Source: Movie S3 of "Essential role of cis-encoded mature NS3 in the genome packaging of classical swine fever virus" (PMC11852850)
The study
The authors ask what is needed to package the RNA genome of CSFV, a pestivirus. They co-transfect pig kidney SK-6 cells with a helper virus and a subgenomic replicon (DI) that lacks the core-to-NS2 genes and cannot make particles alone, then test the supernatant on fresh cells.

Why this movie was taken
It is one of three live recordings of different helper/DI pairs. Fresh SK-6 cells received 100 µL of supernatant from cells co-transfected with CSFV-Δcore-N2177Y (helper without core protein, carrying NS3 mutation N2177Y, known from earlier work to compensate for missing core) and CSFV-DI-N2177Y-mCherry. Bright-field (grey) is overlaid with mCherry (red), which reports DI gene expression; the helper is unlabelled. One image every 15 min, compiled at three frames per second; cultures were first checked for fluorescence 12 h after infection. No clock or scale bar visible in the frames supplied; scale not stated.

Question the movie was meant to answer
Does red signal appear in the cell layer, when and where, does it change over time, and what happens to the cells?

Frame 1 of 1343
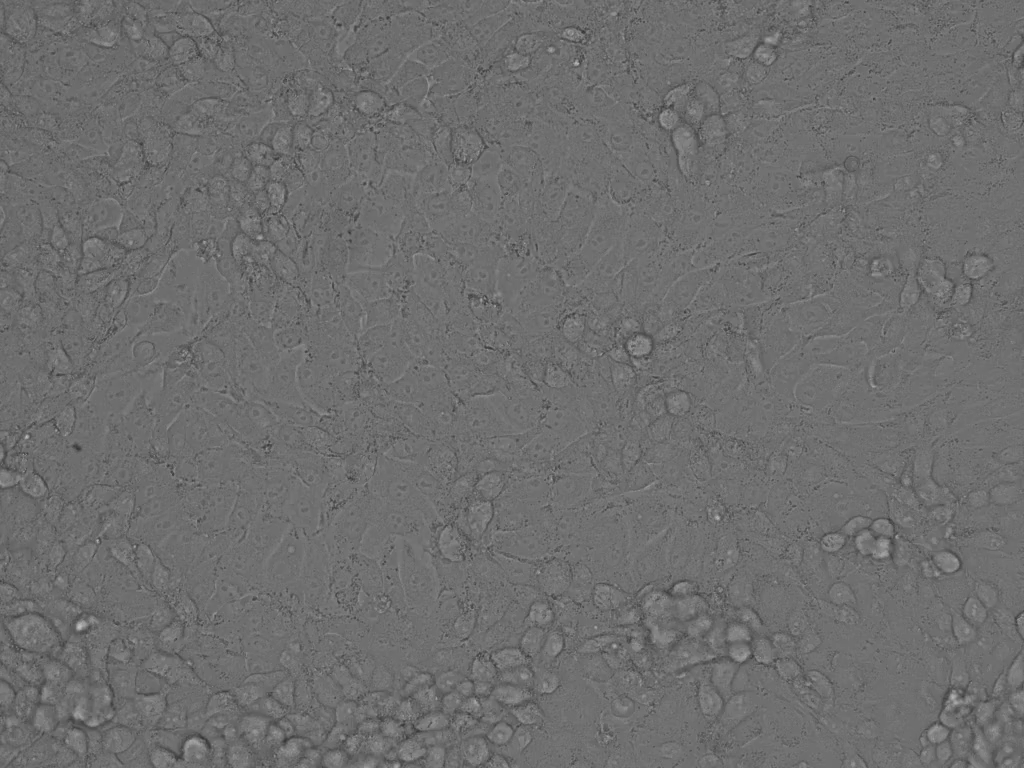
The SK-6 pig kidney cells form an almost continuous sheet and show no detectable mCherry, so DI gene expression has not yet reached a visible level. Most are flat and spread, with faint edges and granular cytoplasm. Others are rounded or piled into mounds, especially along the lower edge of the field. The isolated, sharply outlined round cell could be preparing to divide, loosely attached or dying; one frame cannot separate these, and rounding alone is not evidence of viral damage.

CSFV carries a positive-strand RNA genome. Known pestivirus biology is that particles enter by endocytosis and the RNA is translated directly into a polyprotein, whose NS3-to-NS5B proteins copy it on cytoplasmic membranes. The DI RNA keeps this replication machinery but lacks core, the envelope proteins, p7 and NS2. The helper can supply the envelope proteins, p7 and NS2, but neither RNA encodes core.

mCherry made in these fresh cells would therefore suggest that DI RNA was packaged without core, delivered and translated, presumably with the NS3 change N2177Y compensating. Later spread could mean new particles from cells holding both RNAs, or division of DI-positive cells. The unlabelled helper may already be present, so a dark cell is not necessarily uninfected.

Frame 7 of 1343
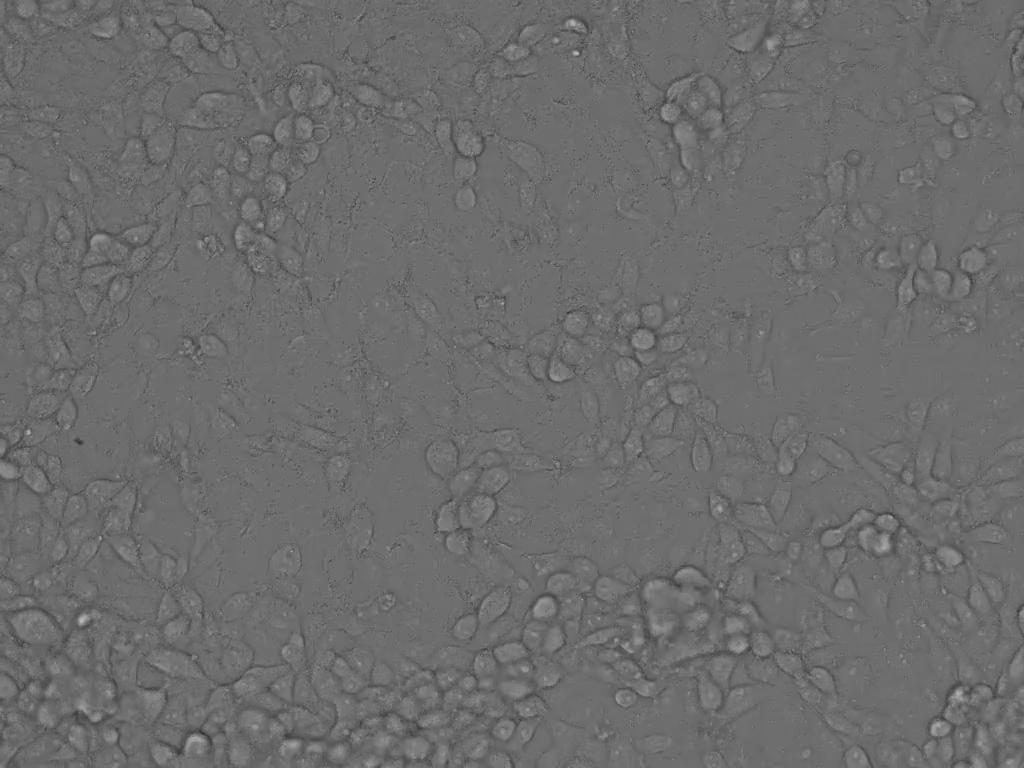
The SK-6 cells still show no detectable mCherry, so DI gene expression remains below the visible level. This fits either a delay while delivered RNA is translated and copied, or no DI delivery to these cells; dark cells cannot separate the two.

The raised cells now stand out as oval, spindle or wedge-shaped bodies with clear borders, especially around the central group and the mounds, while the flat cells between them fade into smooth areas. Only one 15-minute step has passed, and a rise in focus is the simplest reason: it sharpens tall cells and hides very thin ones. The smooth areas are therefore not evidence of gaps, and nothing here shows that the cells have retracted or loosened their contacts. What the change does reveal is that the culture already has two layers of shape, a thin spread sheet and rounded or piled cells on or among it.

The isolated round cell remains single and intact, showing neither division nor lysis. The mounds also persist, giving no clear sign of virus-induced killing.

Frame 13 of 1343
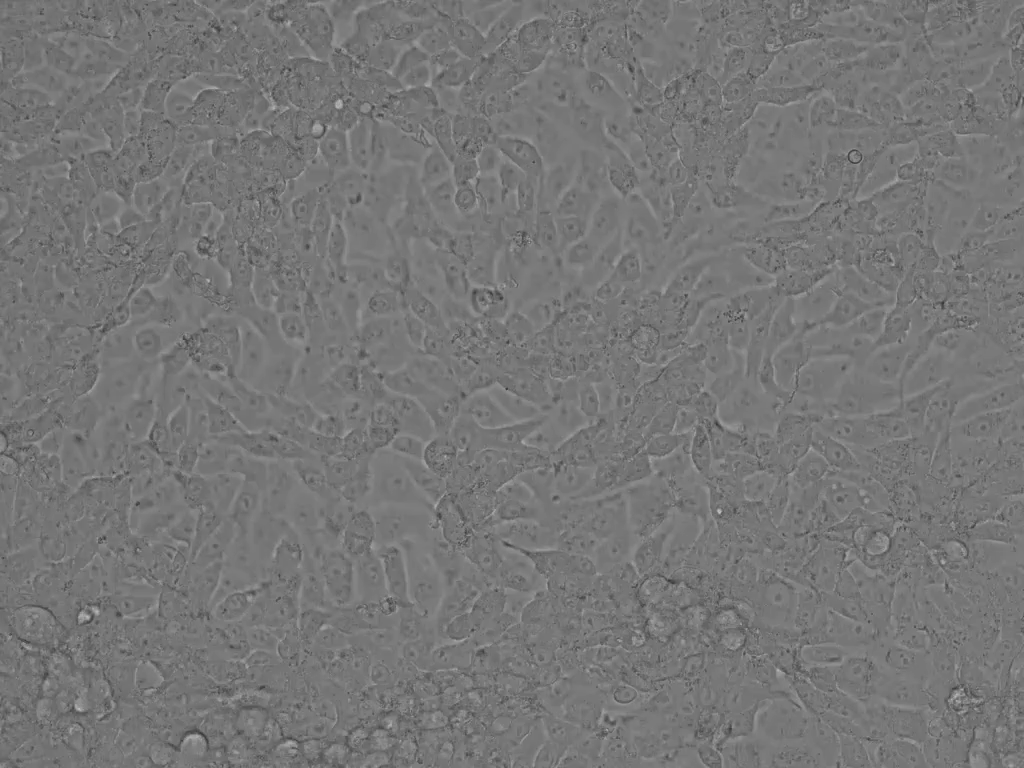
The SK-6 cells are a spread, attached layer, and mCherry is still undetectable, so there is no sign yet of DI gene expression. The areas that looked empty now show thin, angular cells with nuclei, nucleoli and long borders touching their neighbours. Cells could not have crawled into all these areas in one 15-minute step, and the central round cell and the mounds have kept their places, so focus has dropped to the flat cells and the sheet was continuous all along.

The mounds are rounded cells sitting on or among the flat ones, perhaps crowded or poorly attached. Wild-type CSFV usually does not kill SK-6 cells, but pestivirus replicons lacking NS2 can, because they keep producing free NS3: strong damage begins about 24 hours after such a CSFV RNA is transfected into SK-6 cells (PMC8310069). The largely intact layer therefore gives a useful baseline for judging later damage, though it does not rule out early infection.

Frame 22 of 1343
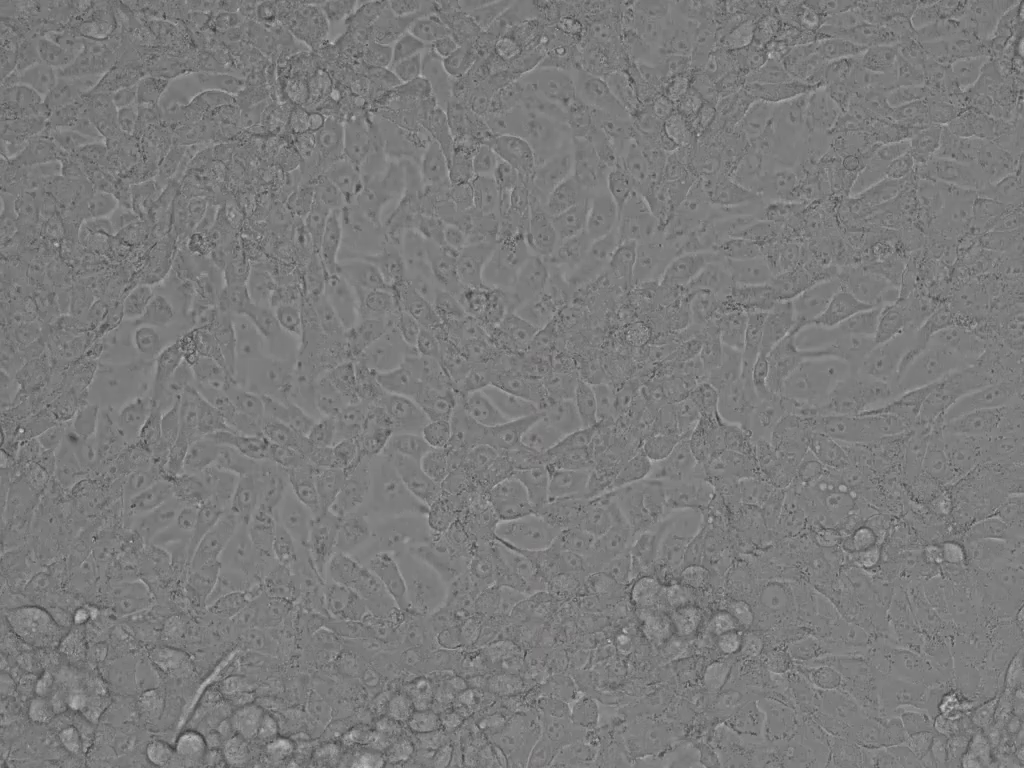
The SK-6 cells show no secure DI gene expression yet. A very faint mCherry tint appears first in one small patch of the granular, crowded group beside the large round granular cell near the centre. In the next images it weakens, and by now equally faint tints lie at several unrelated places in the layer, so the patch cannot be told from background. It must return at the same place and brighten before it counts as evidence of delivery. A slow rise would be expected, since known pestivirus replication first has to copy the RNA, and mCherry must then fold and mature.

The flat cells change shape modestly over about 30 minutes: margins shift and some narrow bodies broaden, consistent with crawling and spreading. Rounded cells in the mounds look more distinct, including small clusters near the upper edge, but focus has also changed, so new rounding is uncertain. The patch shows no clear damage, and the layer remains attached.

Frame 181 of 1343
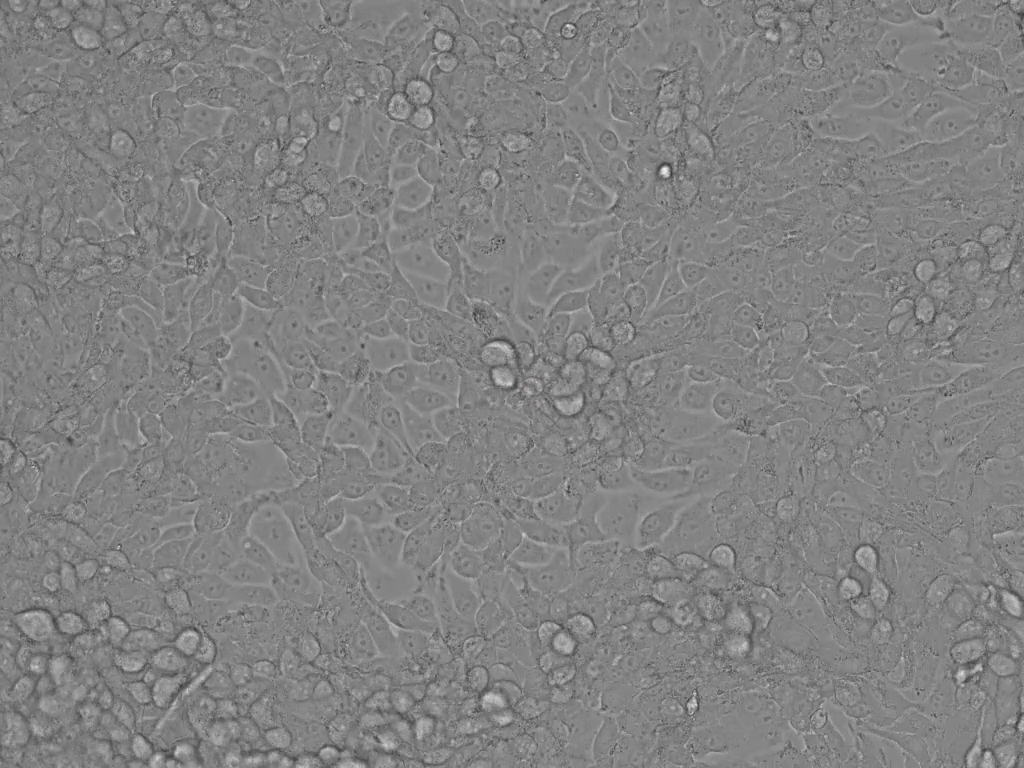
One small group of SK-6 cells is probably expressing the DI genome. Over about eight and a half hours, faint mCherry fades out, then returns after roughly two hours at the same central site and keeps recurring there, first in flat cells and now mainly in a small rounded cell. Repetition at one place favours real expression, and so delivery without core, but the signal flickers near the detection limit without lasting brightening or spread.

The cells there rise from the flat layer, first a few and then a compact mound. DI replication could cause this if free NS3 stresses and loosens the cells, and rounding could also dilute or hide the signal. However, rounded clusters with no visible mCherry also grow near the right and upper edges, so crowding by division, poor attachment or unlabelled helper are alternatives. One such mCherry-dark cell in the upper part of the layer shrinks into a dense, refractile body, probably dying. Elsewhere flat cells keep changing shape and the layer remains attached.

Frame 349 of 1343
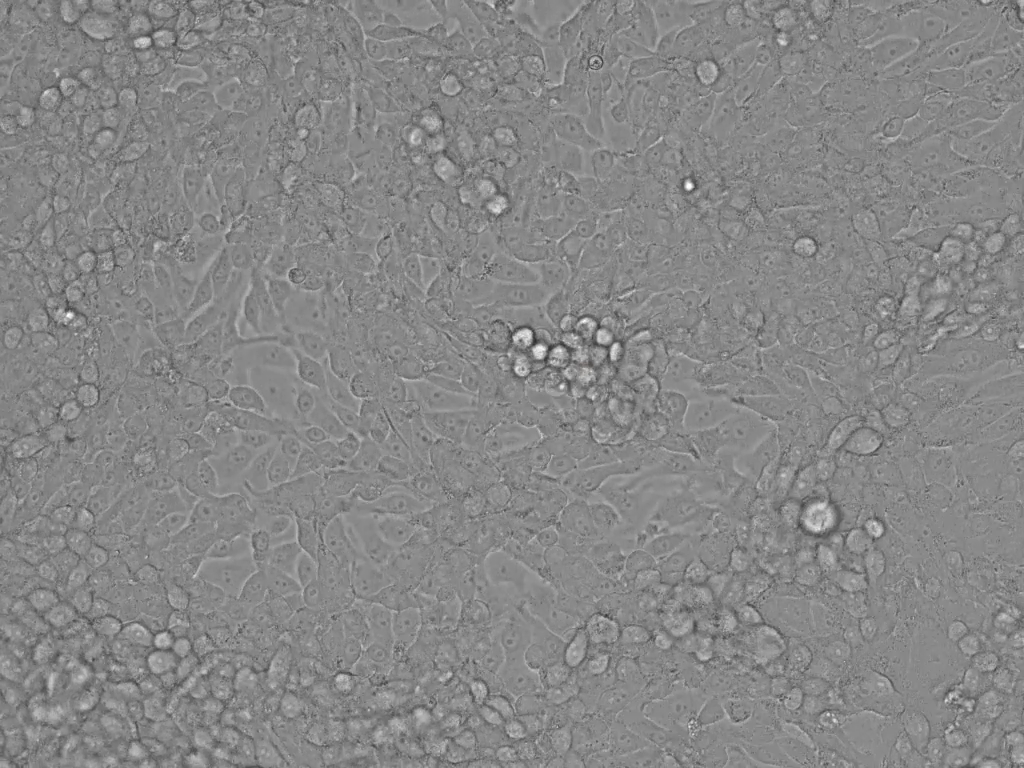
The SK-6 cells in the central mound are rounding further and condensing, while DI gene expression stays barely detectable. Over about nine hours, the mound goes from a few broad, overlapping cells to a dozen or more small, sharply separate, highly refractile ones. The first bright cells appear in its middle and the rest follow toward its far end, while its lower flank swells outward. The smaller, denser bodies suggest cytoplasm losing volume, so some cells may be stressed or dying. Division may add cells, and height above the focal plane adds brightness.

Faint mCherry recurs only within this mound and moves from the small rounded cell at its edge to cells near its middle. It still supports delivery without core, but shows neither amplification nor spread beyond the mound.

An mCherry-dark cluster also rises from the flat layer to the lower right. One unusually large cell there stays round for about five hours and becomes granular and refractile, which is long for ordinary mitosis. Rounding is therefore not specific to visible DI expression; crowding or unlabelled helper remain possible.

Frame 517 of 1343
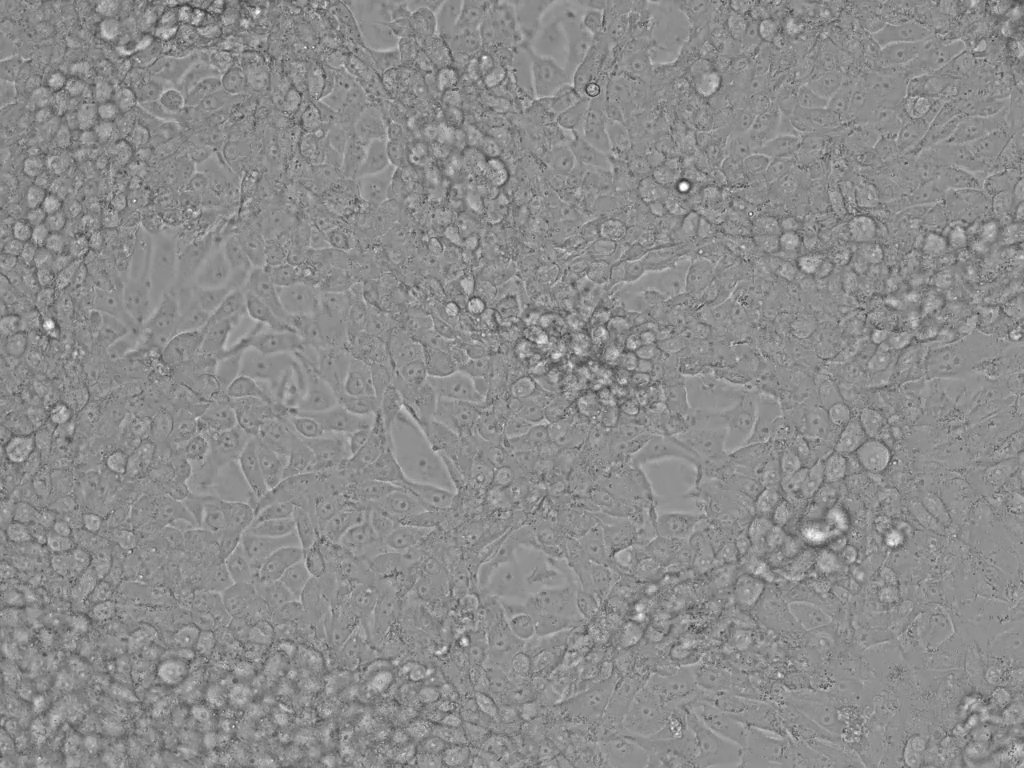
The SK-6 cells of the central mound are probably crowding into a deeper heap. Over about nine hours, its bright, separate spheres dull one after another, until the centre is uneven and granular while small wedge-shaped cells with clear outlines ring its edge. Some dulled cells may have died, since cells that lose membrane integrity also lose refractility, but stacking and focus would give the same look, so widespread death is not shown. mCherry drops to the background within the first hour, while the mound is still bright, so leakage from the dulling cells does not explain the loss. The signal was always near background, so evidence for DI delivery remains weak.

The large mCherry-dark round cell splits into two similar bright bodies after about seven hours round, so it was probably in a slow, strained mitosis. The pair then stays refractile and merges into a curved outline instead of flattening, suggesting faulty division or stress. Rounded, mCherry-dark cells also multiply along the left and upper parts of the layer, consistent with crowding by division. Most of the layer stays attached, with no visible spread of DI expression.

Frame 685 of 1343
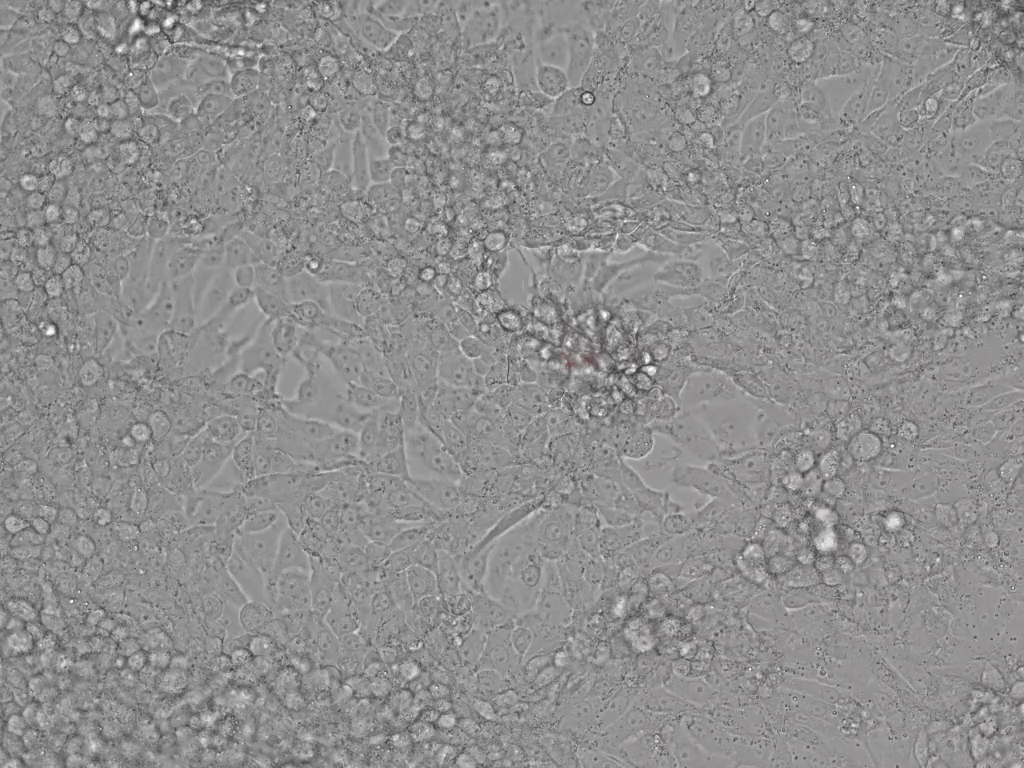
The SK-6 cells of the central mound are expressing the DI genome again, now more convincingly. mCherry returns faintly at the core about midway through an interval of about nine hours, persists and strengthens into two adjacent patches. Continued replication and translation would explain this, though stacking cells can also concentrate signal. Two patches could mean two expressing cells, by division or local transfer, but borders there are too blurred to tell. mCherry is not seen beyond the mound; a weak, diffuse haze over the lower right is background.

The mound's cells show clear outlines, becoming wedge-shaped and splayed around the core, with small refractile cells on its right flank. Most are therefore intact cells in a crowded heap, not a mass of dead ones.

The layer is probably also under tension: smooth areas open above the mound, possibly gaps or very thin cells. The mCherry-dark band to the lower right separates into two compact clusters, so contraction and clustering are not specific to visible DI expression.

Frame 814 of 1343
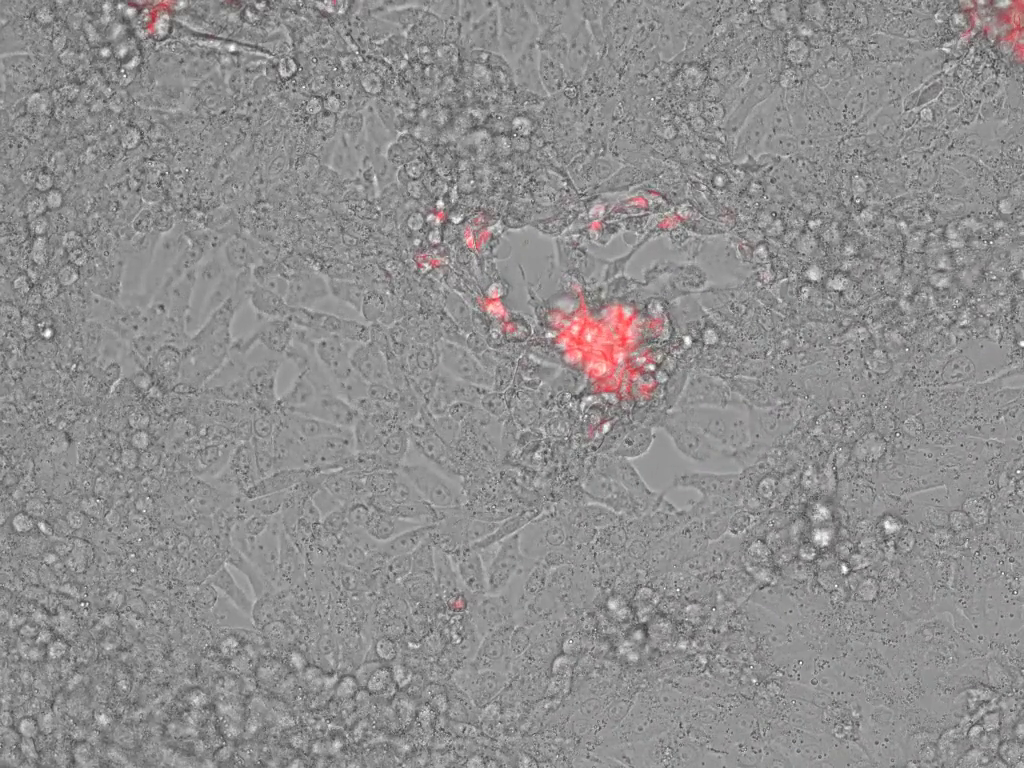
The SK-6 cells of the central mound are now expressing the DI genome strongly, which settles the earlier doubt about the faint signal. Over about seven hours, mCherry spreads from the core through most of the mound. Its total roughly doubles every hour for the first four to five hours, then rises more slowly. The climb is smooth from image to image, so it fits accumulating replicon RNA and translation, with signal recruited from more cells, rather than a single jump in exposure; the brightest cells reach the top of the display range.

Separate mCherry-positive cells appear along the rim of the gap above the mound, in clusters at both upper corners and at one small site well below. All become visible within about two hours of one another. Such scattered sites fit particle-mediated delivery without core better than division alone, though migration could contribute. A full infection cycle plus visible expression is unlikely within this interval, so these cells were probably infected earlier, and their near-simultaneous rise suggests a group infected at about the same time.

Flat cells beside the mound retract into islands and strands, making true gaps likelier. The lower-right clusters remain mCherry-dark, so clustering still does not require visible DI expression.

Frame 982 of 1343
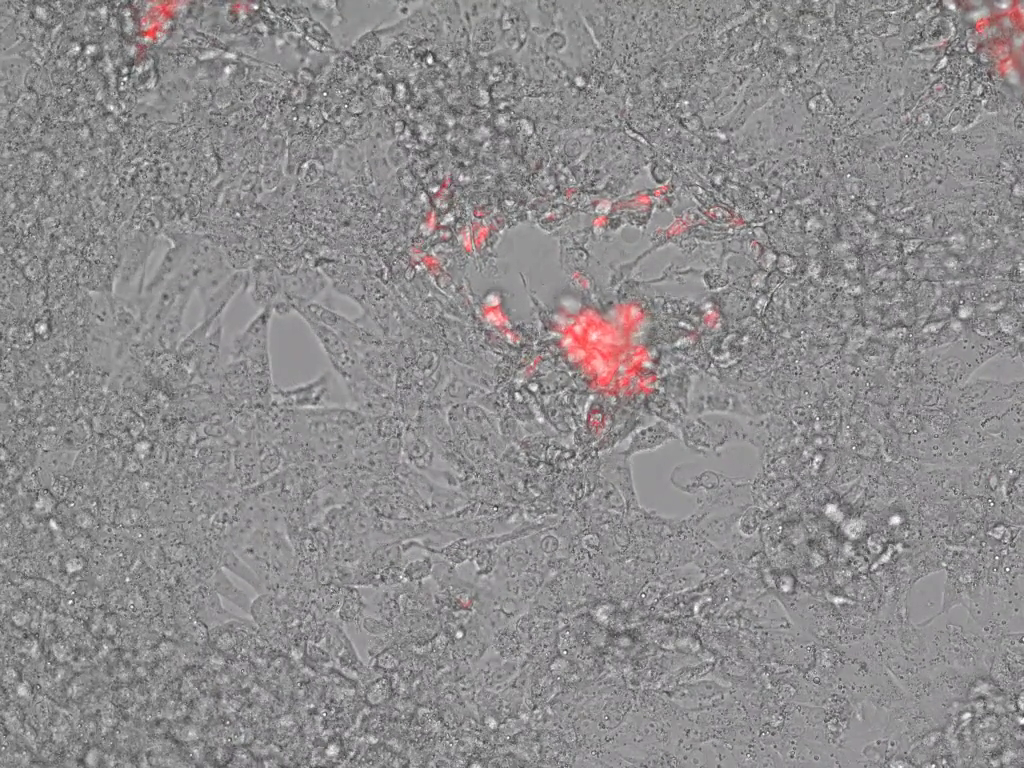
DI gene expression in the SK-6 cells of the central mound peaks and begins to fall. Over about nine hours, mCherry climbs about a quarter further in the first three to four hours, then slips back by about a sixth while staying strong. Protein loss or cell loss may now outweigh synthesis, although changing height, focus and bleaching could contribute, and display saturation hides the true peak.

DI-positive cells also move. One at the mound's right flank drifts steadily away, and the mCherry-bearing projection at its top becomes a separate small cell in the gap, so migration can account for some sites near the mound. Along the rim of the gap, including its right side, mCherry extends through more elongated or rounded cells, consistent with later detection, movement or local transfer.

The layer keeps pulling apart. The gap below the mound roughly doubles as flat cells retract, stranding one with a thin tether. In the upper gap an isolated cell contracts into a dark, compact body, then turns paler and granular but stays attached, so contraction there is not simply death. A new gap opens well to the left among mCherry-dark cells, so retraction does not require visible DI expression; tension or unlabelled helper could contribute.

